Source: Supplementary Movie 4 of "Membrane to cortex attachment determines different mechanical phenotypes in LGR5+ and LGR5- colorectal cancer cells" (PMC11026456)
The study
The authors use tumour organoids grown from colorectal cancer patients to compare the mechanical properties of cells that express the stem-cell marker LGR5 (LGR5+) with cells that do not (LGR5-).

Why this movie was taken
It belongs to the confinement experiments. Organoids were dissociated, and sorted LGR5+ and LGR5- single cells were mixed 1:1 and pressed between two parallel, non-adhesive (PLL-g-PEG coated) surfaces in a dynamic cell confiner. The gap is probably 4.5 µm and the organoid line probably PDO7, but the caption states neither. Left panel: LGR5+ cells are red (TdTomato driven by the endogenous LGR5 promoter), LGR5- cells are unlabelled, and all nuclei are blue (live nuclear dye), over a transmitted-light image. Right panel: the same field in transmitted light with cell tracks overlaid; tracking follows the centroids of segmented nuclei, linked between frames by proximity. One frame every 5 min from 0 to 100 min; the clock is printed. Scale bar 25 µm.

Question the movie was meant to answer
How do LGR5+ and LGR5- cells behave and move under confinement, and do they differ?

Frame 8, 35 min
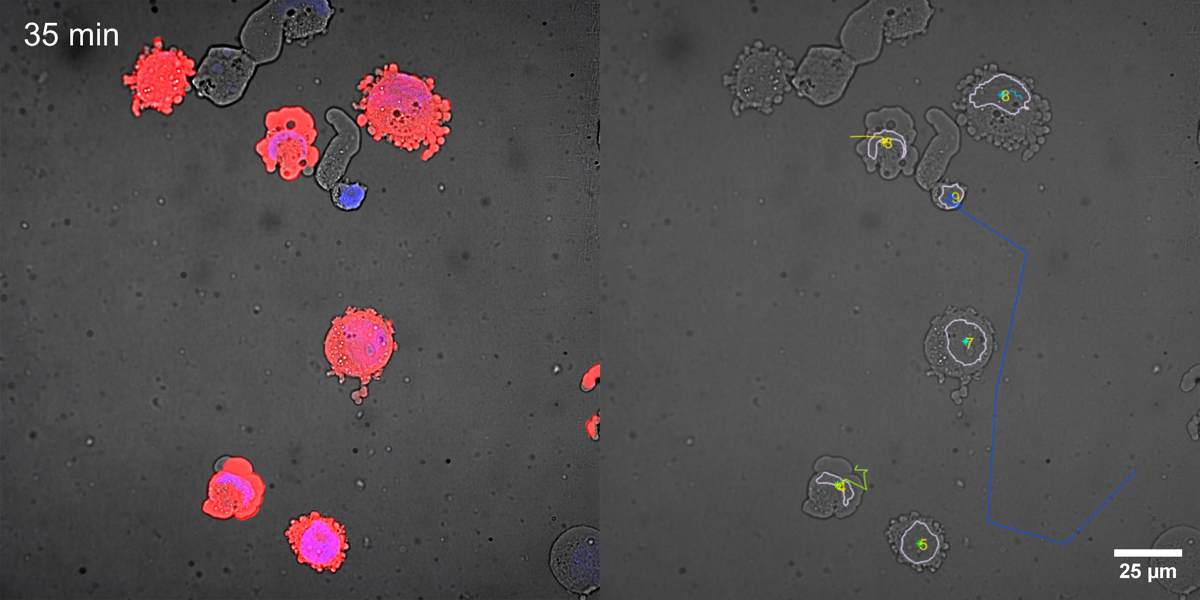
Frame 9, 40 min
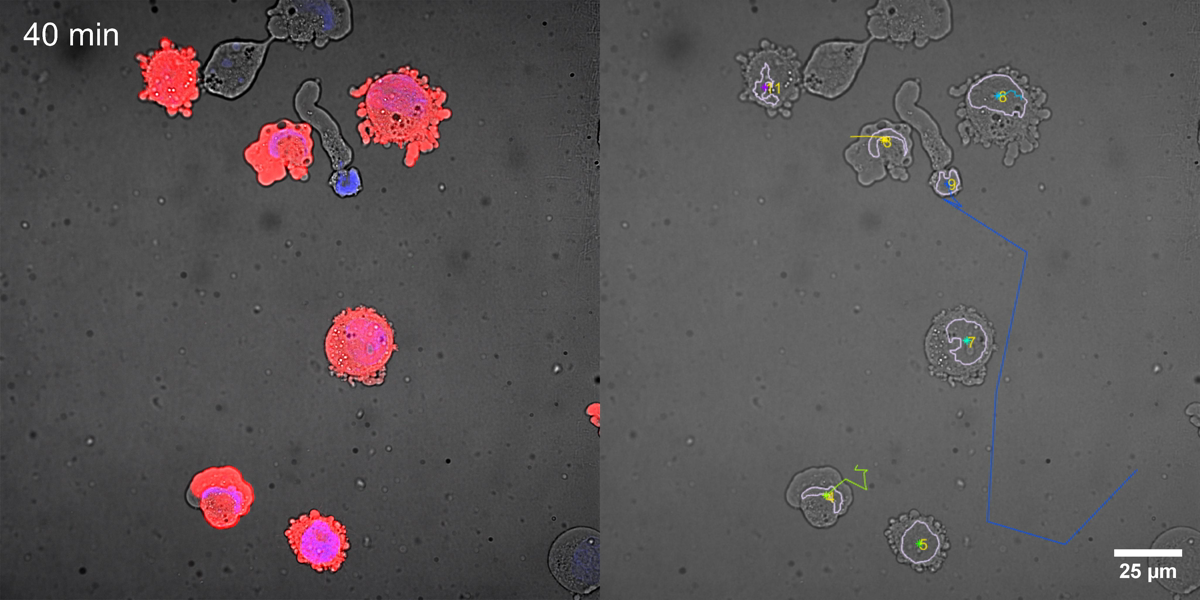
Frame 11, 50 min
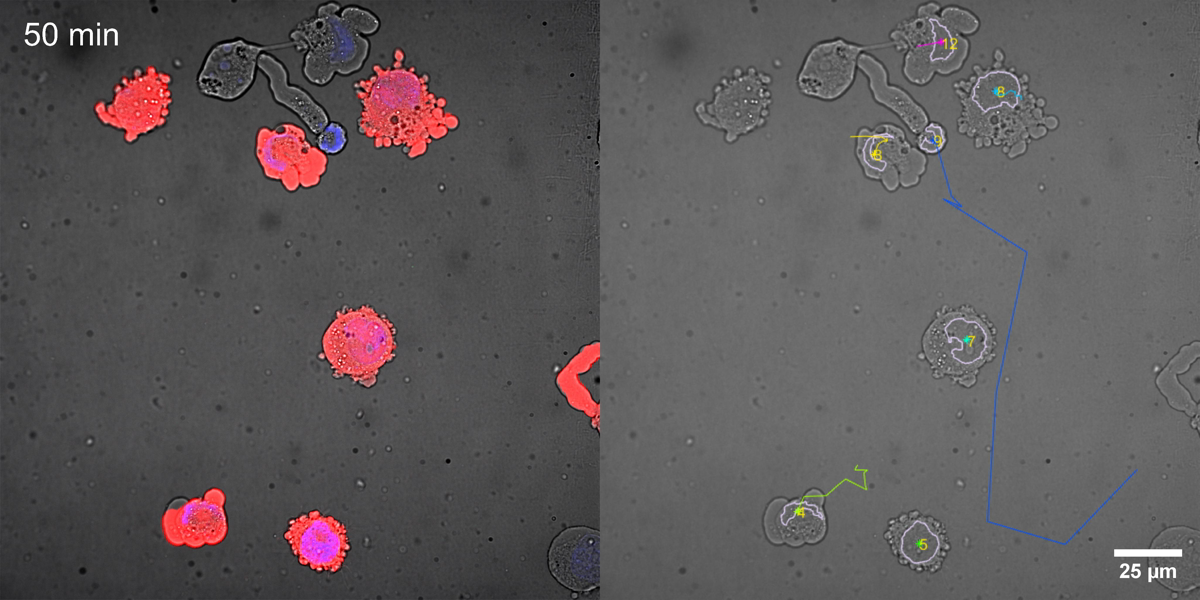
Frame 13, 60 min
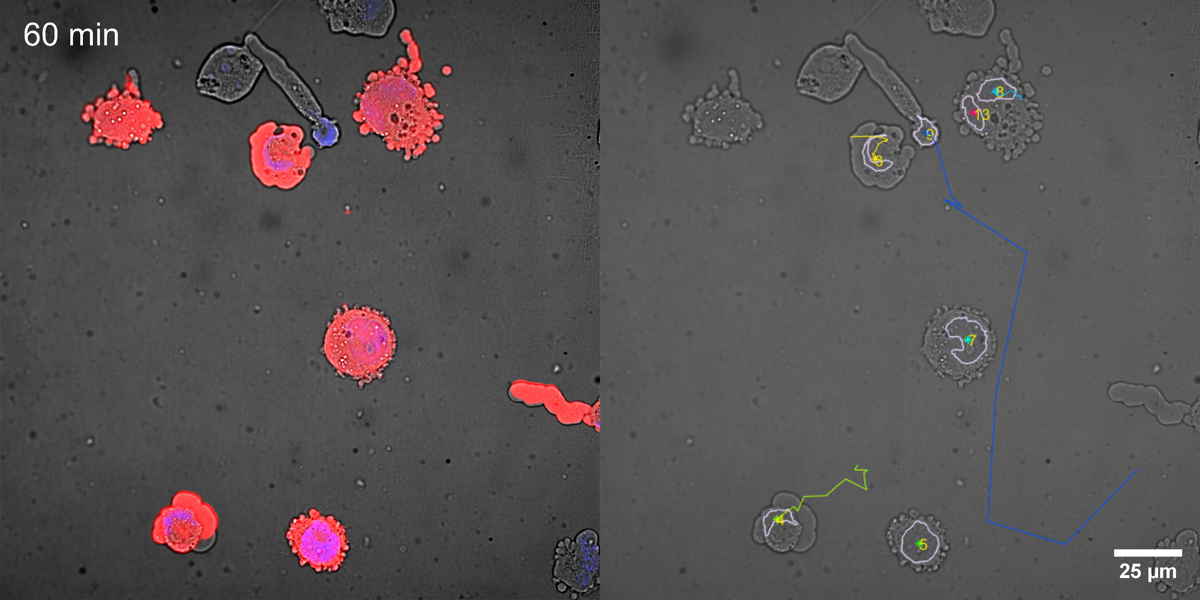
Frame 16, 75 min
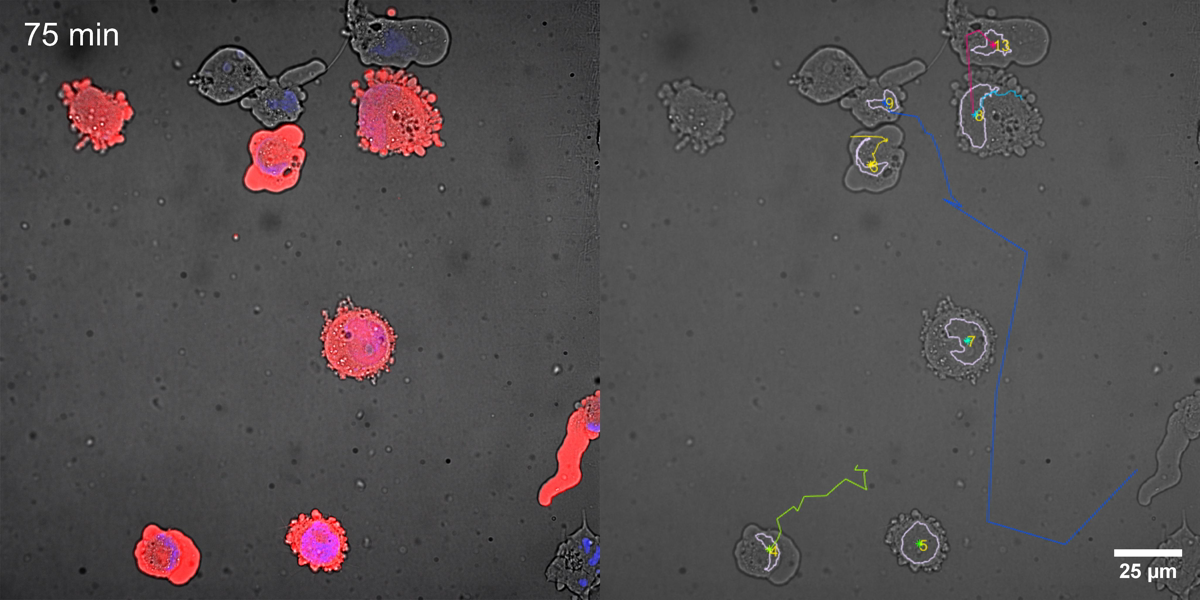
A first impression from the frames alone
Reversible rounding and brightening of the nucleus when cytoplasm leaves for the lobe. Between 30 and 60 min the nucleus shrinks in projected area, rounds and brightens in a tiny granular body while most cytoplasm sits in the lobe. At 65-75 min, as the lobe empties back, it widens and dims. If the nucleus spans a fixed gap, a smaller projected area means a smaller volume. That would make this reversible nuclear volume loss and chromatin concentration caused by cytoplasm moving within the cell, not only a mechanical brake at the neck. If the nucleus does not fill the gap, or the gap varies, it may simply have become taller.

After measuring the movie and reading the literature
Squeezed nucleus shrinks and brightens, recovery unproven
In one squeezed cancer cell whose contents moved into a long lobe, the stained nucleus covered about a quarter to a third less area and looked brighter for about half an hour, then dimmed without clearly regaining its area; three other cells that shifted their contents showed little such change, and nuclear volume could not be measured.

The test that would decide this, nuclear volume in 3D with raw intensities, cannot be run on these files. What follows concerns one nucleus in one movie.

An LGR5- cell in Movie 4 stops travelling, becomes a small round body joined by a narrow neck to a long lobe, and later drains back. The first reader saw its nucleus become small, round and bright, then wide and dim, and proposed reversible volume loss.

The shrinking is seen. Corrected for fading with two other nuclei, area falls from 826 px at 20 min to 559 at 35 min; against the mean of the first five frames the drop is 27%, and the first frame alone was only 677. Brightness rises about 1.4-fold over a noisy early baseline. Simulated fading would cost about 1% of area by 35 min, and the comparator nuclei lose 3-8%. About 60% of the drop is present at 25 min, before the neck forms. The nucleus becomes a U around a dim pocket rather than a ball, with dye reaching the neck.

Recovery is doubtful. At 70 min the nucleus dims and is drawn into a strand. Area at a fading-scaled threshold stays low (560, then 430-491 px). The half-bright area, which goes against my reading, rises from 237 to 379 px before falling back. Corrected total dye falls from about 64k to 25-28k, whereas simple re-swelling should conserve it.

The proposed cause does not clearly repeat: 0 of 3 judged cells in two movies. In a Movie 3 LGR5- cell the nucleus bends at constant area, 3425 to 3405 px. A Movie 5 LGR5+ cell shows no relation. A Movie 3 LGR5+ cell shows a weak inverse trend, with steps up to 10%. Only one of the three is LGR5-, and only one of its events was compared, so this limits the claim rather than excluding it.

I favour folding of a soft nucleus in a contracted body, probably seen in one confocal plane (Methods), at 55%, untested. Real compaction keeps 20%, because section dye was roughly flat while area fell; damage about 10%.

Fig. 2 shows curved and stretched nuclei but plots no nuclear size or intensity; text, legends and reviews searched do not either. Supplementary figure images were not opened. Leader blebs that exclude the nucleus and chromatin compaction in confinement are known. What is left is one unrepeated time course.

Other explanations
1. Real, partly reversible nuclear volume loss with chromatin concentration (about 20%). For: area drop with brightening and roughly conserved section dye in frames 5-9; brief partial recovery of half-bright area; weak same-direction trend in 1 of 3 other cells. Against: most shrinkage precedes the neck; dye total falls on dimming; no clear repeat in 0 of 3 cells. Volume not measurable.

2. Nucleus becomes taller or moves into focus (counted within the best explanation). For: 4.5 um pillars (if that gap was used) set only an upper limit. Against: comparators change little in frames 5-8, so any focus change is local to this cell; a taller nucleus at unchanged density would lose section dye.

3. Damage: envelope rupture, chromatin herniation or early death (about 10%). For: dye spot at or beyond the neck in frames 9-14, lasting dye loss, roughly a quarter of LGR5- cells dying or dead in Fig. 2g by eye. Against: the cell keeps blebbing to 100 min; no green signal noticed by eye. Green was not measured separately.

4. Pure fading, threshold or saturation artefact (about 5%). Rejected for frames 6-9 by the simulated-fading control; contributes to the late decline (A itself falls 688 to 501 px by frame 17).

The remaining 10% is left unassigned.

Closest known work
Nearest opened: PMC4522647 (by keyword), leader-bleb migration of confined melanoma cells. Same: one large sausage-shaped bleb that generally excludes the nucleus, narrow neck, spherical body, contents trapped by the neck. Differs: the passages read do not measure nuclear size or brightness. Left as new: only a time course of area and brightness in one such nucleus.
- PMC11574006 (opened by keyword): local chromatin compaction in confined migration, stronger in the trailing half, with reversible condensates. Differs: 2 um channels, H2B reporter, constant overall H2B intensity.
- PMC10850064 (opened by keyword): nuclear volume falls on detachment with little cytoplasmic change. Differs: measured volumes, adherent RPE1 cells, no lobes.
- PMC6627020, PMC12583611 (abstracts only): nuclear deformation and recoil in pores; chromatin leakage after rupture.

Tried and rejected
- Fixed-threshold area mixes fading with shrinkage; replaced by comparator-scaled thresholds and simulated fading. The half-bright area gives a partial recovery and is reported as evidence against my reading.
- Automatic outline of the unlabelled whole cell merged with neighbours and was discarded; whole-cell area could not test gap constancy.
- Lobe fraction for the unlabelled Movie 3 cell is invalid (no red mask); visible stages were used. Movie 5 track 12 lobe fraction failed when masks separated; track 5 frame 19 merged with a neighbour.
- Movies 3 and 5 brighten over time, so areas there drift (Movie 3 LGR5+ 3070-4250 px; LGR5- 2426-3519 px); only neighbouring frames are comparable.
- Comparator D not used: blue saturated in up to about 400 pixels.
- The Movie 3 LGR5+ correlation (rho -0.46, p 0.04) is uncorrected for drift or multiple tests. Its largest swing (lobe fraction 0.34, 0.59, 0.37) gives 3768, 3599, 3646 px, so it is not counted as a repeat.

